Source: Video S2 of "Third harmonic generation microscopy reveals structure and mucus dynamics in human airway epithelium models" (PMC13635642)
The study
The authors use label-free THG microscopy (1,300 nm excitation, 1 MHz laser) to image human bronchial epithelium cultured at an air-liquid interface, together with the mucus on top of it. THG is bright where optical properties change sharply, such as at interfaces and small heterogeneities; homogeneous regions look dark.

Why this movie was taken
It is the time-lapse side (orthogonal) view of the region in Figure 3. No dye or bead is described for it; grey level is THG signal. Each frame is a maximum-intensity projection of a z-stack (1 µm steps) along one lateral direction, so height is vertical. Epithelium is at the bottom, the mucus layer above it, and the mucus-air surface is the bright line near the top. The paper calls the bright objects in the mucus cellular debris. The culture was kept at 37°C. The printed clock runs from 0.0 to 40.5 min over 35 frames, about 1.2 min apart. Scale bars 20 µm (from the figure legend).

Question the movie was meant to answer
What happens over time to the mucus layer and the objects in it, at different heights above the epithelium?

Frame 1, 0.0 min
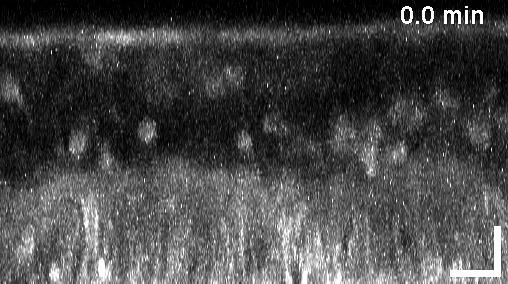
This human bronchial epithelium, grown at an air-liquid interface, is carrying a thick, loaded mucus layer. Such cultures typically contain ciliated cells, mucin-secreting cells and basal cells. In airways generally, secreted mucins swell into a gel that traps particles and shed cells, while cilia beating in a thin periciliary layer push the gel from below. A culture well has no exit, so mucus and debris can accumulate or circulate instead of being cleared.

Here the mucus spans roughly 50 µm between the epithelium and the bright mucus-air interface, several times the reach of a cilium (about 7 µm), so any ciliary drive would have to pass upward through the gel. Most of the mucus is dark, meaning it is optically fairly uniform, though faint haze beneath the air surface suggests some heterogeneity. Debris about 8-10 µm across, compatible in size with shed cells or fragments, hangs at several heights, many pieces in the lower half. The epithelium scatters signal throughout, with bright upright streaks that are probably cell borders or internal structures; its top is gently uneven, and cilia are not resolved.

One frame cannot show transport. The debris will serve as natural tracers, testing whether the mucus moves as one slab, shears with height, or lets objects settle.

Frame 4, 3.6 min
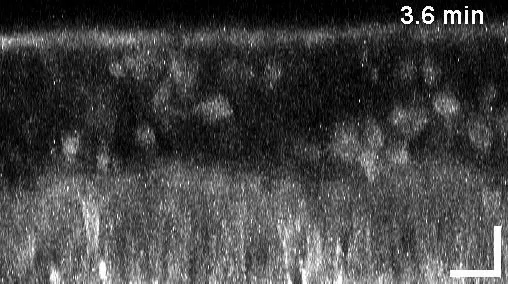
The mucus is shearing with height: its upper part carries debris along while the part nearer the epithelium barely moves, so it is not travelling as one slab. In the upper half, the set of debris changes at almost every time point, too fast to match pieces with confidence; some probably cross the imaged volume along the projection axis, so direction and speed cannot be read here. Lower down, two rounded pieces and the clump resting near the epithelial surface stay recognisable, shifting only about 2 µm or less. A group extending to mid-height also persists, so the boundary between moving and held mucus seems uneven. One small low piece fades and is gone by 2.4 min, so the lower layer is not completely fixed.

Slow lower mucus is surprising if cilia directly beneath are driving the flow. Possibly this patch is weakly ciliated, or its mucus is anchored by secreted strands, while upper mucus is pulled by transport elsewhere in the culture. The epithelium and layer thickness change little.

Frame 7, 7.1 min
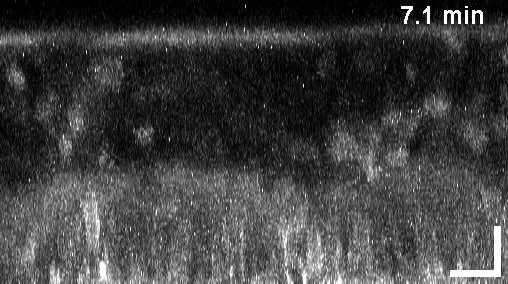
The mucus is deforming in a graded way, creeping slowly near the epithelium and faster higher up, so there is more than a simple split between moving and held gel. In the persistent group, three pieces drift the same way, toward the two isolated low pieces. The highest moves about 8 µm in 3.5 min, one at mid-height about 4 µm and a lower one about 2 µm, while the clump at the epithelial surface hardly shifts. This revises my earlier view that direction and speed could not be read, though only the lateral component shows here.

Elsewhere, upper debris still turns over between time points, and the large central piece is gone by 4.8 min, so flow also differs at similar heights. The held pieces keep their heights, arguing against rapid settling. Probably the lower gel is anchored or weakly driven, while distant ciliary transport drags the upper gel, which yields gradually.

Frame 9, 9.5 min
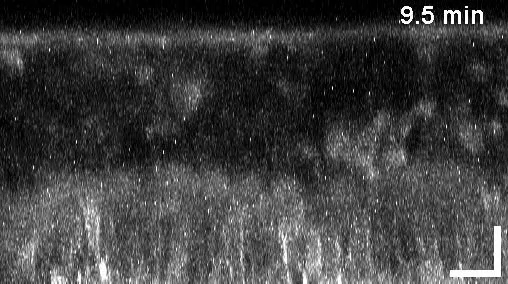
The low mucus is losing pieces that had been nearly stationary, so it is not as firmly held as I suggested earlier. At the end of the view opposite the persistent group, both isolated rounded pieces and their small low neighbour dim almost in place by 8.3 min; at 9.5 min one is gone and the other is only a faint trace. They show no drop toward the epithelium, so settling is unlikely. Probably local gel slipped along the projection axis and carried them out of the imaged volume; breakup or loss of contrast could look similar.

The persistent group keeps shearing the same way, and its upper part speeds up. The small topmost piece is no longer recognisable by 8.3 min. The bright piece below it shifts about 4-5 µm in 2.4 min, having needed 3.5 min for about 4 µm before, while a lower piece moves about 2 µm and the clump at the epithelial surface 1 µm or less. A faint object just under the air interface may move about 11 µm likewise, which would extend the gradient upward. Other upper debris still turns over untraceably. With the epithelium steady, lateral variation in mucus anchoring or ciliary drive is a plausible cause.

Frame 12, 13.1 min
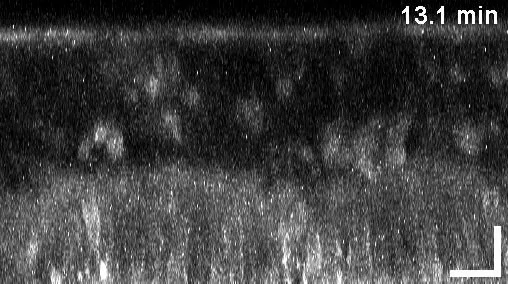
The low mucus is gaining debris as well as losing it, so material is exchanged here rather than being steadily cleared. In the region that recently lost its isolated pieces, an elongated cluster is present by 10.7 min. By 11.9 min it has become an arch-like clump about 17 µm across, just above the epithelium. Its lower flank stays nearly in place from 10.7 min while the rest changes, so it was probably carried in along the projection axis and then slowed in the sluggish lower gel. Overlapping pieces at different depths could also make the arch. With its arrival path hidden, some sinking cannot be excluded.

The persistent group keeps shearing: its leading mid-height piece creeps about 2-3 µm, while the lowest clump moves about 1 µm. Its highest piece blends into the others and can no longer be followed securely. Higher up, the large piece is gone by 10.7 min and others replace it. The epithelial streaks hold still, so this is mucus movement, probably driven partly from outside this patch.

The mucus also begins to thicken: its air surface, level until about 9.5 min, rises by roughly 1.5 µm by 13.1 min while the epithelium stays put. Fluid secretion, swelling or inflow of thicker mucus are all possible.

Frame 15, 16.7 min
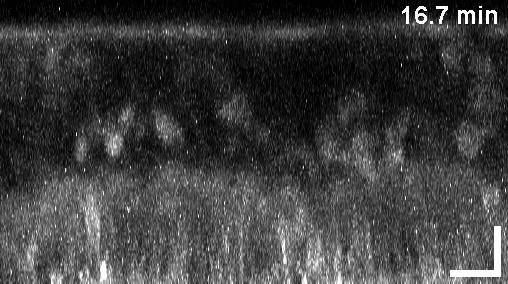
The mucus is still shearing, and debris that had looked like a single arch is coming apart into separate pieces. The arch's two lower flanks stay within about 1 µm of where they were, while its crown dims by 15.5 min and is barely recognisable at 16.7 min. Another piece appears above one flank by 15.5 min and remains. The arch was therefore probably several neighbouring or overlapping pieces; faster gel may have carried the crown away along the projection axis, though breakup or reorientation could look similar.

Farther along, an elongated piece well above the epithelium creeps about 2 µm in the drift direction seen earlier, and a slightly higher one moves about 6 µm, extending the shear gradient outside the persistent group. That group's lower pieces and the isolated low piece beyond it scarcely move. None of these held pieces sinks, which argues against settling on this timescale. Upper debris keeps turning over above a steady epithelium, consistent with lower gel anchored or weakly driven. The air surface climbs by nearly another micrometre, so the layer is still thickening slowly.

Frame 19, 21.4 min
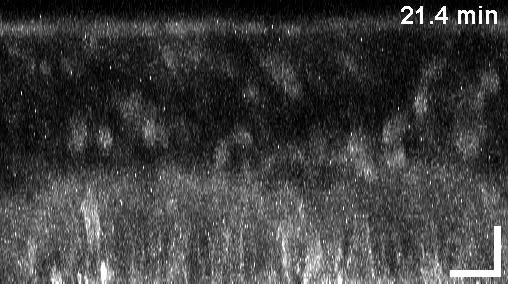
The lower mucus is yielding as well as the upper mucus, so its grip is intermittent. One flank of the former arch holds its lateral position within about 2 µm. The other stays nearly still until 20.3 min, then slips, ending about 4 µm along in the earlier drift direction. The elongated piece beside them also speeds up late, its lower end moving about 6 µm. Its upper end now leans farther downstream, as if stretched by shear, although a second overlapping piece could look similar.

Farther along, a faint piece about 12 µm above the epithelium creeps roughly 6 µm at constant height, while a lower neighbour visible from 19.1 min moves only about 2 µm. The slow creep passes without sinking, and the persistent group's lowest pieces stay put. By contrast, a large mass roughly 15 µm wide appears only at 19.1 min, so nearby gel probably swept it through, perhaps along the projection axis. Uneven anchoring or fluctuating ciliary pull could explain this.

The layer is also thickening: its air surface rises about 1.7 µm in these 4.8 min while the epithelium holds its level, and the flanks of the former arch end 2-4 µm higher, though changing overlap could raise them too.

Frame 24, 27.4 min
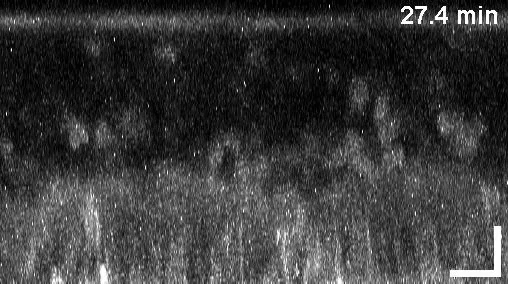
The mucus is shearing strongly enough to turn whole debris chains over, while its base stays held. In the chain farthest from the former arch but one, the highest traceable piece drifts about 11 µm in the usual direction by 25.0 min, a middle piece 3-4 µm or less and the lowest 1 µm or less. The chain leaned upstream, stands nearly upright by 25.0 min and then leans downstream; a group at the end of the view tips likewise over a nearly fixed base. This supports gel that is gripped below and dragged from above.

The former arch's flanks, until now nearly held, probably slip about 8-11 µm downstream by 23.8 min, dimming as they go, and a similar pair appears upstream at 25.0 min. Replacement seems likelier than elastic recoil, since the chains show no reversal, but identities are insecure. That later pair creeps only 1-3 µm, so local grip probably varies.

Between these sites the low mucus is gaining debris. Two small pieces there creep about 2 and 5 µm, and by 26.2 min a broader mass lies beside them against the epithelium. The air surface rises about 2.6 µm over a steady epithelium, so the layer is thickening faster than before, while upper debris still turns over.

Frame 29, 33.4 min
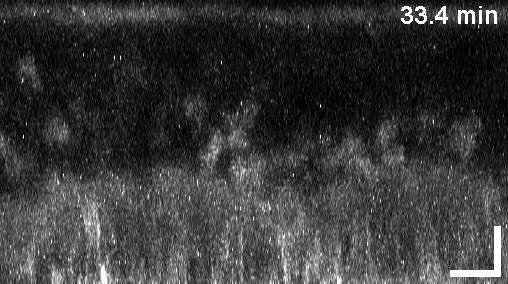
The mucus is still shearing in its usual direction, and this interval suggests how steep the gradient is. In the clump building near the centre, the base against the epithelium stays within about 2 µm, while a piece some 13 µm above it creeps about 5-6 µm between 29.8 and 33.4 min. At the former arch site the gel is not held: the leading piece of the pair there drifts about 7-8 µm in 6 min at nearly constant height, again without settling, and its partner moves the same way and is lost by about 32 min. An elongated piece in the upper mucus seems to move about 12 µm in the last 1.2 min, several times faster, though that match is tentative.

An oblique chain appears at 29.8 min, reaches high into the mucus by 31.0 min, then breaks up and is almost gone by 33.4 min. Flow along the projection axis probably carried its parts away at different speeds.

The air surface rises by about another 3 µm while the epithelial streaks hold position, the fastest thickening so far at about 0.5 µm/min. Thicker mucus flowing in is a plausible cause; secretion or swelling could contribute.

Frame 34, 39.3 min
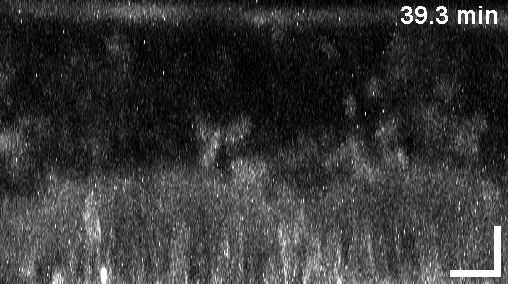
The mucus keeps shearing over a base that is held at some sites but not at others. The central clump and the groups beyond it stay within about 1-2 µm for six minutes. At the former arch site, the last low piece still creeps about 4 µm in the usual direction by 36.9 min, rises about 3 µm, then fades and is nearly gone by 39.3 min, while a low cluster at the adjacent end of the view becomes clearer. Exchange near the epithelium therefore continues, and attachment of the low gel seems patchy, perhaps through mucin strands or uneven ciliary drive.

Higher gel still flows past. An oblique string of debris appears by 34.6 min. One rounded piece in it drifts steadily about 5 µm in the usual direction by 38.1 min, while a neighbour at similar height may travel about 15 µm, if correctly matched. All have faded or left by 39.3 min. Their lateral drift is too slow to take them out of view, so exit along the projection axis is likely. The central clump also loses its upper part by 38.1 min, leaving a Y-shaped remnant above its fixed base.

The rounded piece rises 2-3 µm rather than sinking, again arguing against settling. The air surface gains less than 1 µm and levels off, so thickening has probably paused.

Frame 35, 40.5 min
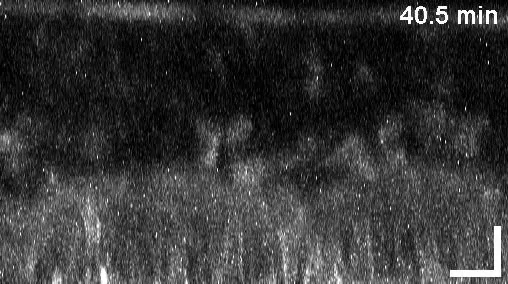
The mucus ends the recording still moving in its upper part over a nearly held lower layer. In this last 1.2 min, the two compact pieces about 25-30 µm above the epithelium are no longer recognisable where they were, and two others sit somewhat higher nearby. A true rise is possible, but exchange along the projection axis is likelier, because neither new piece matches an old one in both shape and position. Below roughly 20 µm, the Y-shaped remnant, the clump beneath it and the groups farther along stay within about 1-2 µm. The epithelium and air surface hold steady over this step.

Across 40 min, debris has mostly reported mucus flow rather than settling: it is exchanged quickly high up, while low pieces creep, hold, occasionally slip or are replaced without clear sinking. The layer has also thickened by about 10 µm in all, over an epithelium that kept its level. Probably the lower gel is intermittently attached or weakly driven by cilia here, while transport elsewhere in the culture pulls the upper gel. Neither anchoring nor ciliary beating is resolved, so that mechanism remains inference.

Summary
In such cultures, cilia push mucus from below, and a gel that is gripped unevenly shears. Here the mucus sheared throughout, always with the same lateral drift. Most debris more than about 25 µm above the epithelium became unrecognisable from one time point to the next, while many pieces within about 15 µm crept, held or occasionally slipped. Between 3.6 and 9.5 min, one debris group deformed in a graded way, fastest at its top. Low pieces were lost by 9.5 min and others arrived by 10.7-11.9 min. Slips near 21-24 min and chains tipping over nearly fixed bases by 27.4 min suggest uneven, intermittent grip. A central clump built up against the epithelium from about 21 min and then stayed, while the former arch site kept drifting and had almost emptied by 39.3 min.

Meanwhile the layer thickened by about a fifth. Its air surface, level until about 9.5 min, rose about 10 µm by 35-36 min, at about 0.4 µm/min and fastest between 21 and 33 min, then levelled off; the epithelium stayed put. Anchored or weakly driven lower gel, with upper gel pulled from elsewhere, is the probable mechanism of the shear; the cause of the thickening is unknown.

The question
The movie answers this partly. Debris exchange is fast in the upper mucus and slower, with intermittent slips and replacements, near the epithelium; no piece clearly settles. The base clump of the persistent group is recognisable at 0.0, 9.5, 16.7, 33.4 and 40.5 min, whereas the debris above it changes. The frames from 3.6 to 9.5 min show the gradient best, and those from 21.4 to 27.4 min show slips and tipping. Comparing 9.5 with 35.7 min shows the layer thickening. Flow along the projection axis is hidden here. The authors' face-on companion movie of this region, over about 3 min, shows debris moving together in one oblique direction, hardly at all in the plane just above the periciliary layer and several times faster in other planes. That supports the gradient and makes exit along the hidden axis plausible. Upper pieces still cannot be matched reliably in the side view, so true speeds and the cause remain unknown.

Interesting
1. The mucus thickens by about 10 µm over an unmoved epithelium. Persistent low pieces keep their height within about 1-2 µm, but they lie so low that uniform swelling would lift them only that much, so they cannot separate swelling from fluid or mucus added above. In models of swirling cultures, viscoelastic mucus piles up mid-culture (PMC4975472), so inflow is possible; secretion is another candidate. I am confident of the rise, not of its cause. Mapping thickness across the whole culture, with tracer beads at known heights, would separate these.

2. Retention is patchy: one site keeps its base clump for 40 min and a central one gains a clump and holds it, while the former arch site loses, regains and loses debris. In piglet trachea, mucus bundles move slowly and unevenly, and were proposed to be held by MUC5AC reaching out from goblet cells (PMC5596833); mucin strands or weak ciliary patches could act here. Confidence is moderate for the pattern and low for the cause. Fast ciliary imaging with mucin labelling, then mild reduction of mucin disulphide bonds, would test it.

3. Low gel slips after holding, near 21-24 min, suggesting yielding or detachment. Confidence is low to moderate because identities are uncertain. Faster volumetric bead tracking and microrheology could distinguish these from fluctuating ciliary drive.

